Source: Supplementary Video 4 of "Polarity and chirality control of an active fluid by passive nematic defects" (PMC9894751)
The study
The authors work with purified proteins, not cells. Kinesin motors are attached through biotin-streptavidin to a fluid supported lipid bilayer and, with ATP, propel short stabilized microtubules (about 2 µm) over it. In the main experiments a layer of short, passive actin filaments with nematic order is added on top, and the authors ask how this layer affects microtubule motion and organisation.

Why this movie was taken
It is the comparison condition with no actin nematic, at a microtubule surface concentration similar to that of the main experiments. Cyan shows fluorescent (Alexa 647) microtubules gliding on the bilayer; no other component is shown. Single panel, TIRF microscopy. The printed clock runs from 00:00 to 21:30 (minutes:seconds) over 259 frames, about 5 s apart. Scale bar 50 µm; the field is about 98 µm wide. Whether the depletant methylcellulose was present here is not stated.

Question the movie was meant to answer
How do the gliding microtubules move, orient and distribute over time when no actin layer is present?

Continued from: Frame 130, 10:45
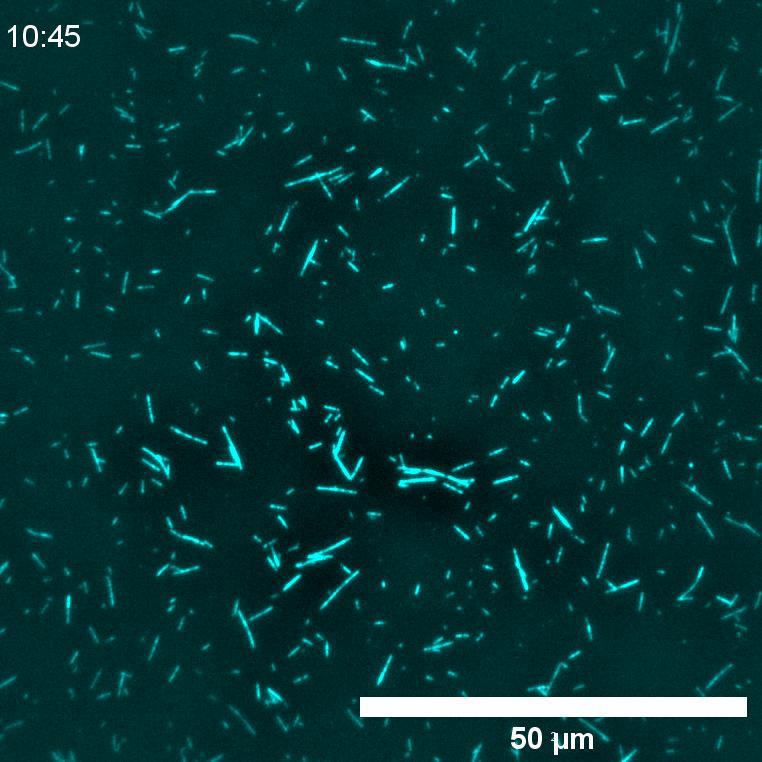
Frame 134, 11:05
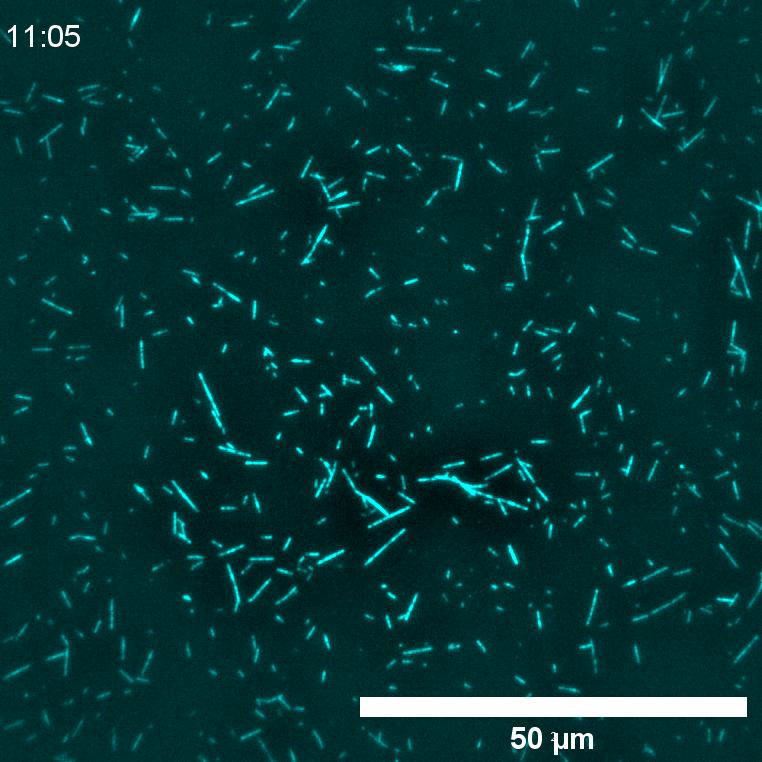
The aligned groups keep sliding apart as the kinesins drive their members at different speeds. Below and right of centre, the former stack draws out from about 10 to 14 µm by 11:05. Its front runs right at roughly 0.35 µm/s while its tail manages only about 0.15 µm/s, leaving a branched chain. Left of centre, the steep arm of a bright V glides up and away at about 0.4 µm/s. It lengthens from about 5 to 8 µm, so it probably holds filaments sliding out of overlap.

The zigzag splits: its upper filaments move down and left, while its lower arm and a converging rod close a V into a narrow bundle by 11:00. The compact bundle farther below had already released a long rod by 10:50. That rod and a near-parallel neighbour glide up and right at about 0.4 µm/s, until the upper one meets the narrow bundle at 11:05. Collisions both create and dissolve alignment within seconds, and no common axis emerges.

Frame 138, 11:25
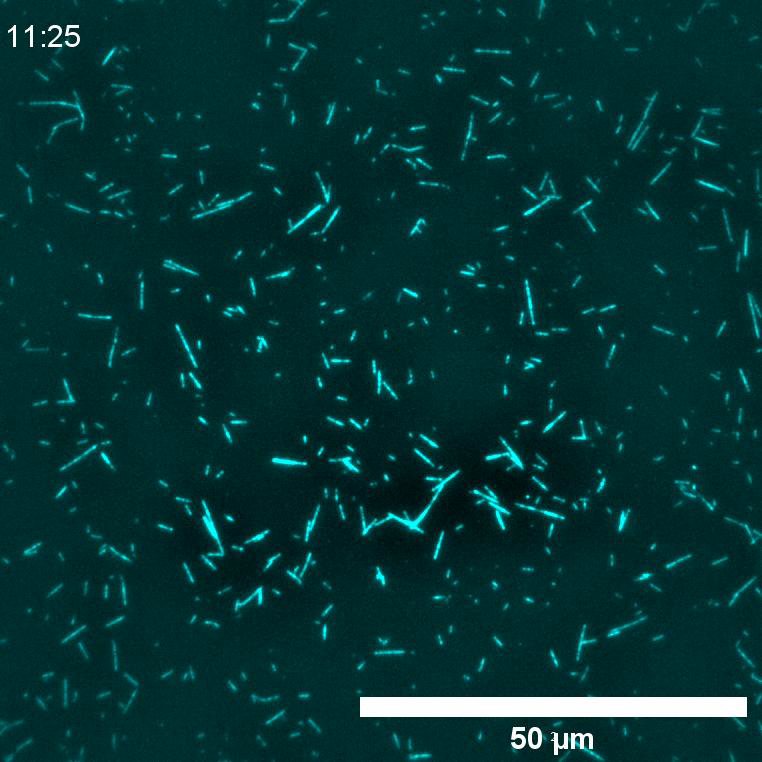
The kinesins drive crossing streams into a new jam below centre, where the obstructed bundle and the rods crossing it fare differently. The narrow bundle moves down and right at about 0.3 µm/s until 11:15, then its tip nearly stops. The first rod crosses and clears it by 11:15, still gliding up and right at roughly 0.4 µm/s. As more rods arrive, the group becomes a zigzag about 20 µm long by 11:25. This is probably a chain of contacts that can slip past one another.

Farther left, two rods approaching from nearly opposite directions overlap in a bright, steep bundle, so alignment here need not mean shared polarity. The steep arm I described as sliding out of overlap separates into a long rod and a shorter one by 11:15, supporting that reading, while the filaments it left compact into a spindle about 4 µm long. The branched chain on the right collapses and splays. Still, no common axis emerges.

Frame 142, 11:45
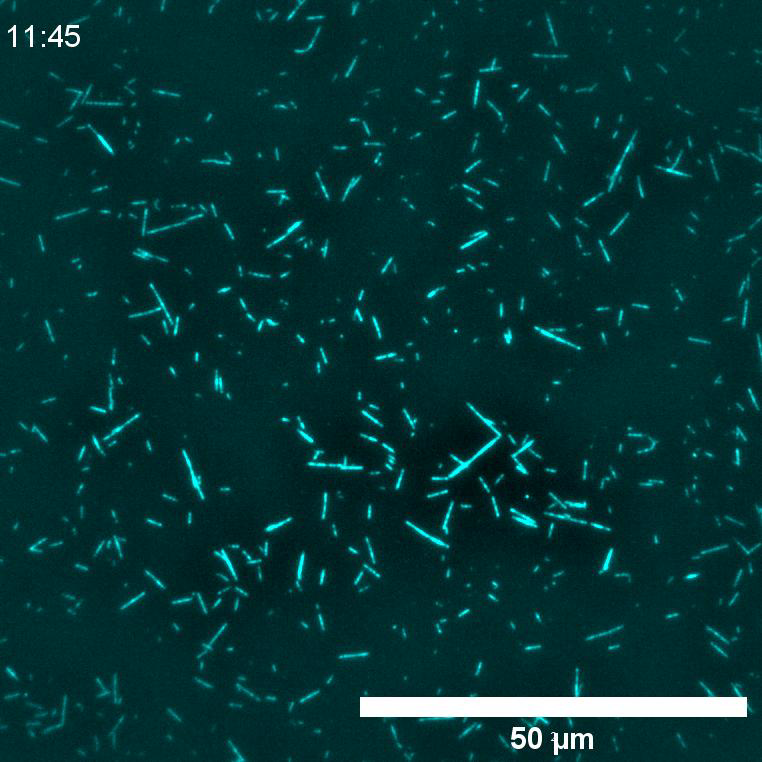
The kinesins pull the zigzag below centre apart within 5 s, supporting the idea that it was a chain of slipping contacts. Its right arm glides up and to the right, its front advancing about 7 µm in 20 s (0.35 µm/s), while a lower rod moves down and right at about 0.2 µm/s. The right-angle V at the first rod's tip by 11:45 is a fresh contact with the rear of a rod gliding up and left, so it need not be a jam.

Farther left, the steep overlapped bundle separates by 11:35. Its upper filament moves up and left at about 0.37 µm/s and the lower one down, so the pair was probably antiparallel, with each filament propelled along its own polarity. A compact rod left of and below centre, probably the earlier spindle, draws out from about 4 to 7 µm because its front outruns its tail (roughly 0.36 versus 0.22 µm/s), consistent with same-direction filaments sliding at unequal speeds. Overlap thus binds neither kind of pair, and orientations stay mixed.

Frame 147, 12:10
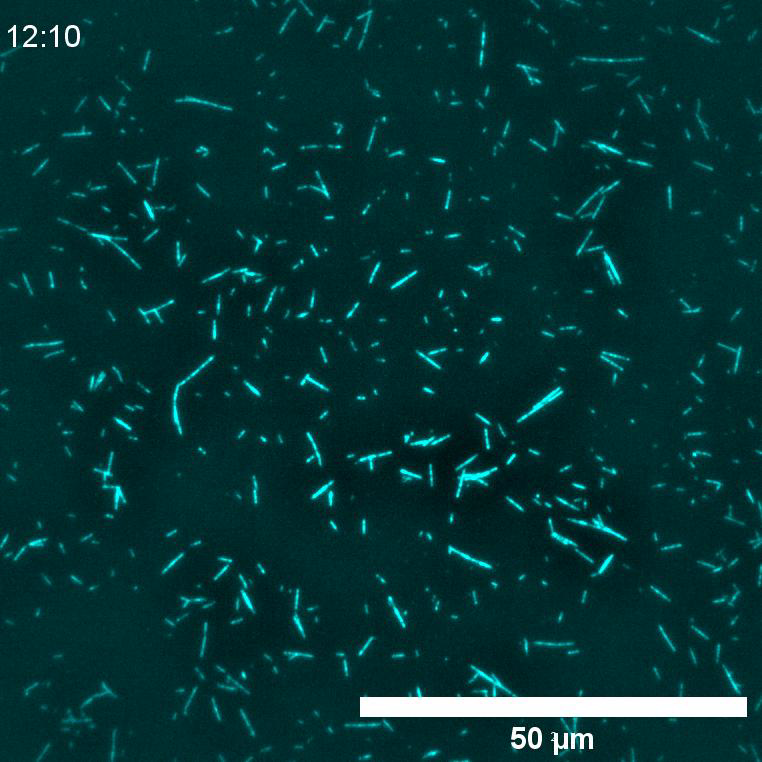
The kinesins keep the filaments moving through most contacts, but where a bundle's front is checked, its rear keeps coming. Below centre, the fresh right-angle V does not jam. By 11:55 the up-and-right bundle has crossed behind the up-and-left rod, and both average nearly 0.4 µm/s over the interval. The bundle shortens from about 10 to 7 µm as trailing filaments probably catch up, and it ends as closely aligned rods with a split front.

Left of centre, the upper filament from the separated steep pair runs upward at about 0.45 to 0.5 µm/s. By 12:00 it proves to be two filaments, a longer leader and a shorter follower, sliding out of overlap. The leader meets the tail of an oblique rod at about 12:05 and slows to roughly 0.2 µm/s while the follower keeps moving at nearly 0.4 µm/s and starts to overlap it again, giving a bent chain about 12 µm long by 12:10. Some filaments may be turning onto the oblique rod's path.

A bright, compact rod below and right of centre stays almost in place throughout, perhaps an antiparallel pair in balanced overlap or a transiently stuck bundle. Orientations remain mixed.

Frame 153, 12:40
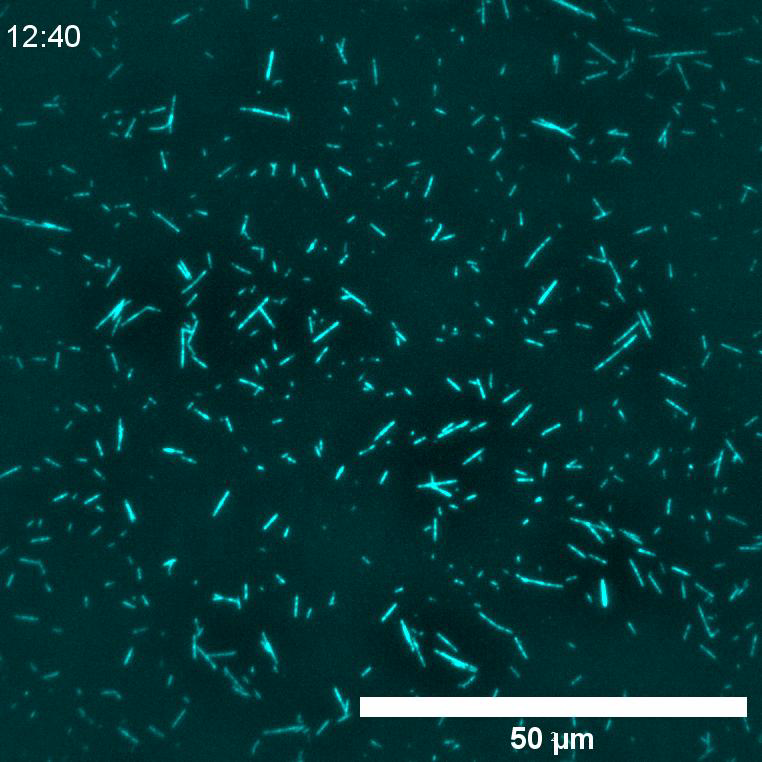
The kinesins leave one knot of filaments blocked while freer groups beside it slide apart. Below centre, converging rods form a branched jam whose junction barely shifts from 12:20 to 12:40, even as its arms rearrange. A steep rod beneath it escapes downward at roughly 0.2 µm/s, so the block is not total. Opposing thrusts with slipping anchors could hold the rest.

Just above, an oblique rod about 6 to 7 µm long separates by 12:30 into a nearly still lower piece and one moving up and right. With other rods arriving, this leaves a patch of similarly tilted filaments by 12:40, though similar tilt need not mean shared polarity. The split-front bundle runs up and right at 0.4 to 0.45 µm/s and opens into near-parallel rods that reach a steep group.

Left of centre, the upright rod separates from the oblique one and keeps going up at about 0.3 µm/s, so it did not turn onto that path. The formerly stationary bright rod appears to swing upright and start gliding after others reach it, arguing against firm sticking. The wider field remains mixed.

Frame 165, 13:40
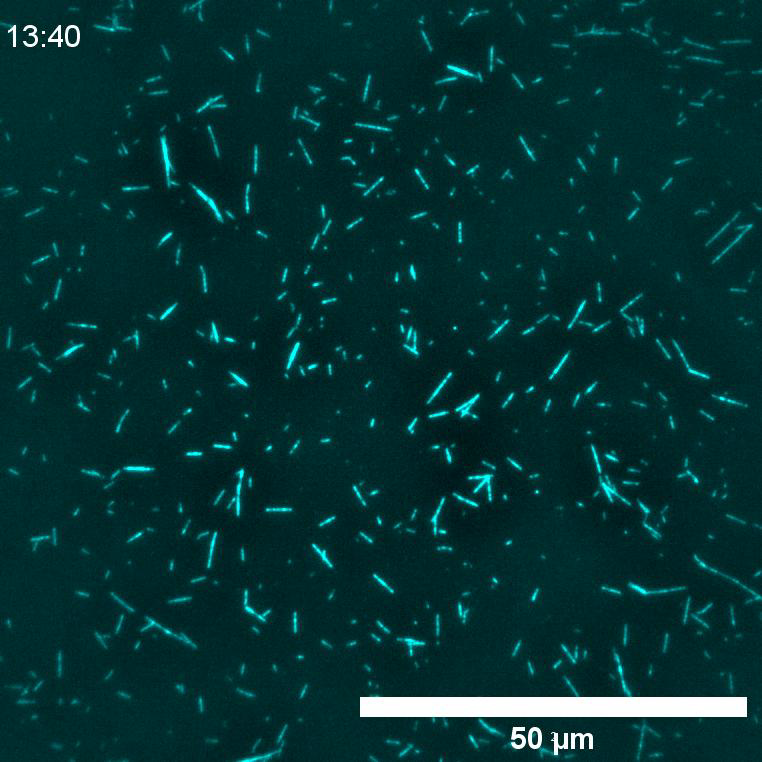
The kinesins drive two oppositely moving rods straight through each other, the clearest case yet that overlap need not stop or turn a filament. Left of and below the centre, one glides up and right and the other down and left. They overlap in a narrow wedge at 13:10, are separate by 13:20 and continue apart to 13:40. Each averages roughly 0.3 to 0.4 µm/s before and after. Since kinesin pushes a microtubule in one direction, passage is likelier than a rebound, so this pair was probably antiparallel.

The branched jam below the centre also yields within 10 s, stretching into a line. One rod leaves leftward at about 0.3 µm/s, while a shorter piece lags behind, so the balance of thrusts was temporary.

Right of the centre, similarly tilted rods persist as a loose group through most of the minute, though its members shift and by 13:40 steep rods and a V interrupt it. This is longer-lived local order, but orientations elsewhere remain mixed.

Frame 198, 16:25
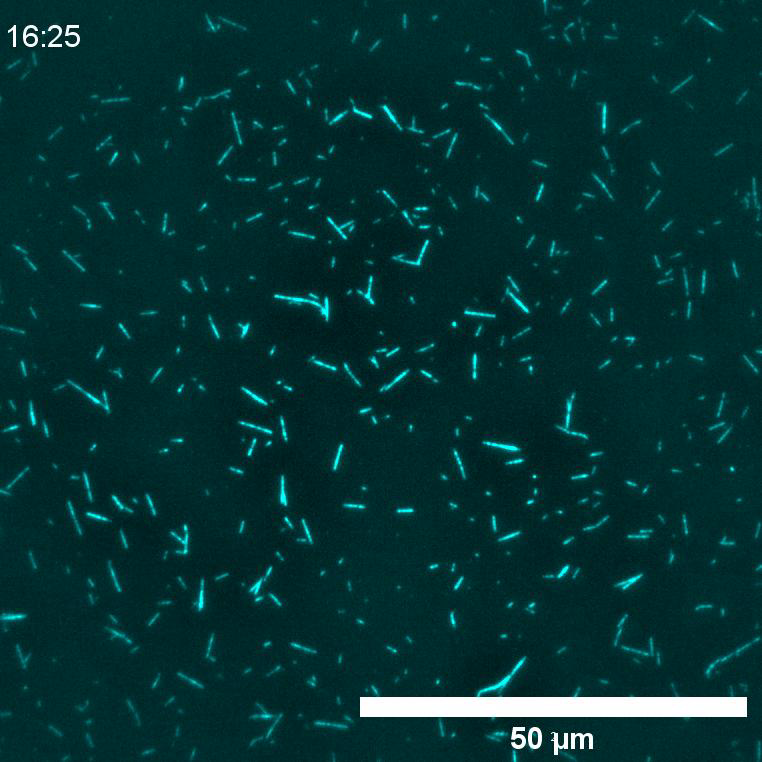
The kinesins keep remixing the microtubules, and almost three more minutes of faster gliding and fresh collisions have not built lasting order. The similarly tilted group right of the centre is no longer recognisable by about 14:35, when mostly steep rods occupy its area. Several rods below the centre lie close to horizontal around 15:30, but that patch is largely dispersed by 16:25. A bright V that forms below the centre at 14:10 is gone by 14:35, while new V-shaped contacts appear above the centre by 16:25.

One long rod, probably the same filament throughout, leaves a crossing at 15:00 and glides left and slightly up along its own axis. It covers roughly 33 µm by 16:25 (about 0.39 µm/s), so its heading survives this crossing. It is not exceptional: the median trackable rod of 2.6 to 5 µm now moves at about 0.29 µm/s, three times the first-minute value, and few such rods stand still. The visible population has meanwhile thinned by roughly 30%, too much for the slight dimming of the label alone, so some filaments have probably left the membrane. Orientations and density remain patchy but mixed, as expected if aligned groups lose members about as readily as they gain them.

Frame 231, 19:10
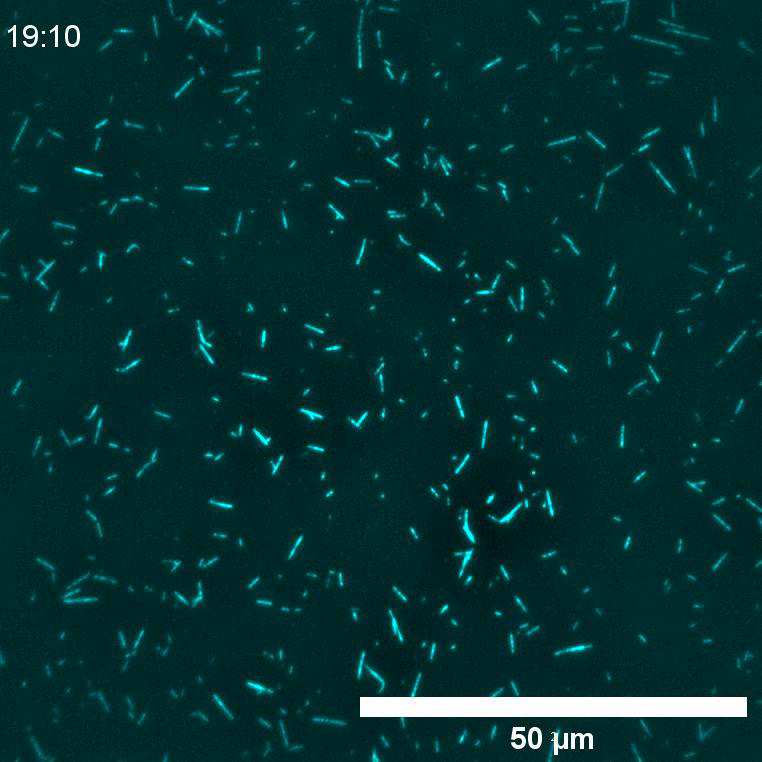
The kinesins still propel the microtubules after 19 minutes, faster on average than at the start, and collisions keep generating groups that fail to last. One rod about 8 µm long, probably the same throughout, appears just left of and below the centre by 16:50 and runs almost straight downward for about 40 µm by 18:15. It averages roughly 0.47 µm/s, as fast as any filament I followed earlier, so ATP does not appear to be running short. Even so, this is only about half the speed kinesin reaches when fixed to glass (about 0.95 µm/s, PMC3108588), while kinesin on another fluid bilayer drove gliding at about 0.3 µm/s (PMC6610617). Conditions differ, but some thrust is probably still lost to anchor slip.

A bright oblique bundle near the lower edge travels up and right until 17:20, splays by 17:50 and is no longer recognisable by 18:15, so its members probably slid apart. A group of steep rods at the right edge at 18:40 has likewise dispersed by 19:10. By then, new bent bundles crowd below and right of the centre. Sparse patches come and go too, while orientations across the field stay mixed.

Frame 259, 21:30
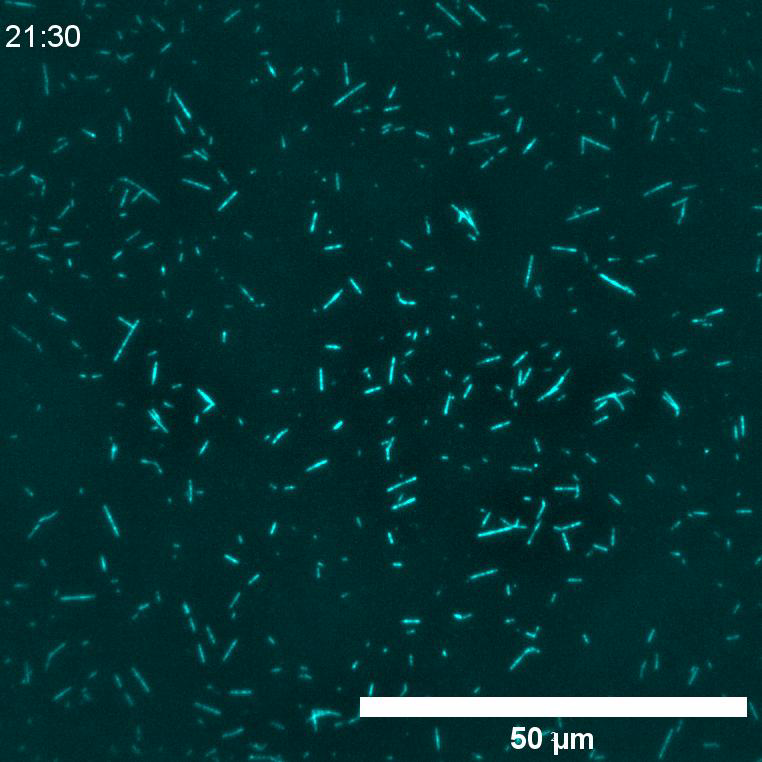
The kinesins keep the microtubules gliding and remixing to the end, but several filaments do not take part. A short rod just above and left of the centre, and another about 2 µm long farther down and left, keep their places for the full 2 min 20 s while neighbours move past or over them. They are probably stuck to a membrane defect or held by inactive motors, though neither is visible. A longer rod, nearly 4 µm, above the centre also stands still from 19:10 to 21:00, then glides off down and to the left at about 0.2 µm/s, so even an arrest lasting minutes can be reversible.

Most filaments run freely: the median trackable rod of 2.6 to 5 µm moves at about 0.31 µm/s. Below and right of the centre, the bent bundles break up by 19:35. Several similarly tilted, steep rods occupy that area at 19:55 but no longer form a recognisable group by 20:20. The area is crowded again at 20:45 and 21:05, including a bright V near the centre that is gone by 21:30.

The final field has short parallel pairs, crossings and uneven density, but no evident common axis or lasting lane, and roughly a third fewer visible filaments than at the start. In this condition, propulsion and reversible collisions produced only temporary local order over 21.5 minutes.

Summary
Kinesins anchored to lipids use ATP to push each microtubule along its own axis in a direction set by its unseen polarity. Because the anchors slip in the bilayer, some thrust is lost, and blocked filaments can rotate, slide or cross.

At 00:00 short microtubules lay at mixed angles. By 01:05 most had moved, but slowly. Gliding then sped up across the population: the median trackable rod of 2.6 to 5 µm went from about 0.09 µm/s in the first two minutes to 0.22 by 06:00 and about 0.3 after 14:00, with single rods near 0.45 µm/s. Meanwhile the visible filaments thinned by roughly a third. Collisions made V-shapes, jams, chains and bundles throughout, most lasting from seconds to about a minute. A jam below the centre stalled at 10:15–10:30, rotated into a parallel stack by 10:35, then drew apart. At 13:10–13:20 two oppositely moving rods probably slid through each other. A similarly tilted group persisted through most of 12:40–13:40 but was unrecognisable by 14:35. At 21:30 orientations were still mixed.

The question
Without actin, microtubules glide mostly straight along their own axes on independent headings, often for tens of micrometres. Contacts slow, turn or briefly align them, but they separate again. Crowded and sparse patches shift without becoming lanes.

The movie answers clearly that no large-scale order appears in this field within 21.5 minutes: the shared-axis order of the rods averages 0.07, close to the 0.06 expected by chance for this number, and the headings of moving rods show no lasting common direction. In the paper's movie of polar streams, by contrast, microtubules stay concentrated in the same lanes for minutes. What actin itself changes still needs actin movies matched in microtubule density and time.

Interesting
1. Overlap rarely binds filaments. Opposed rods pass (13:10–13:40), while bundles apparently moving one way lengthen as fronts outrun tails (about 0.36 versus 0.22 µm/s by 11:45). Weak attraction and slipping anchors could explude neither alone nor together be proven here. I am fairly sure of the separation, less of polarity. Polarity-marked microtubules and a methylcellulose titration would test this.

2. Gliding speeds up about threefold as filaments thin out, and one rod doubled its own speed between 04:00–05:20 and 05:20–06:35. Slow warming, more motors gathering under each filament or fewer filaments sharing them could explain it; another bilayer assay saw no change of speed with time (PMC6610617). I am confident of the rise, not of its cause. Temperature control, fluorescent kinesin and varied filament density would separate these.

3. Arrest varies in length, and short filaments stall more often. The central filaments stalled around 03:20 had left by 05:20, a rod nearly 4 µm long stood still from 19:10 until 21:00 and then glided off, and short rods stayed put to the end. Weak engagement and firm sticking are plausible but uncertain. Imaging motors and membrane together, with photobleaching recovery at arrest sites, could distinguish them.

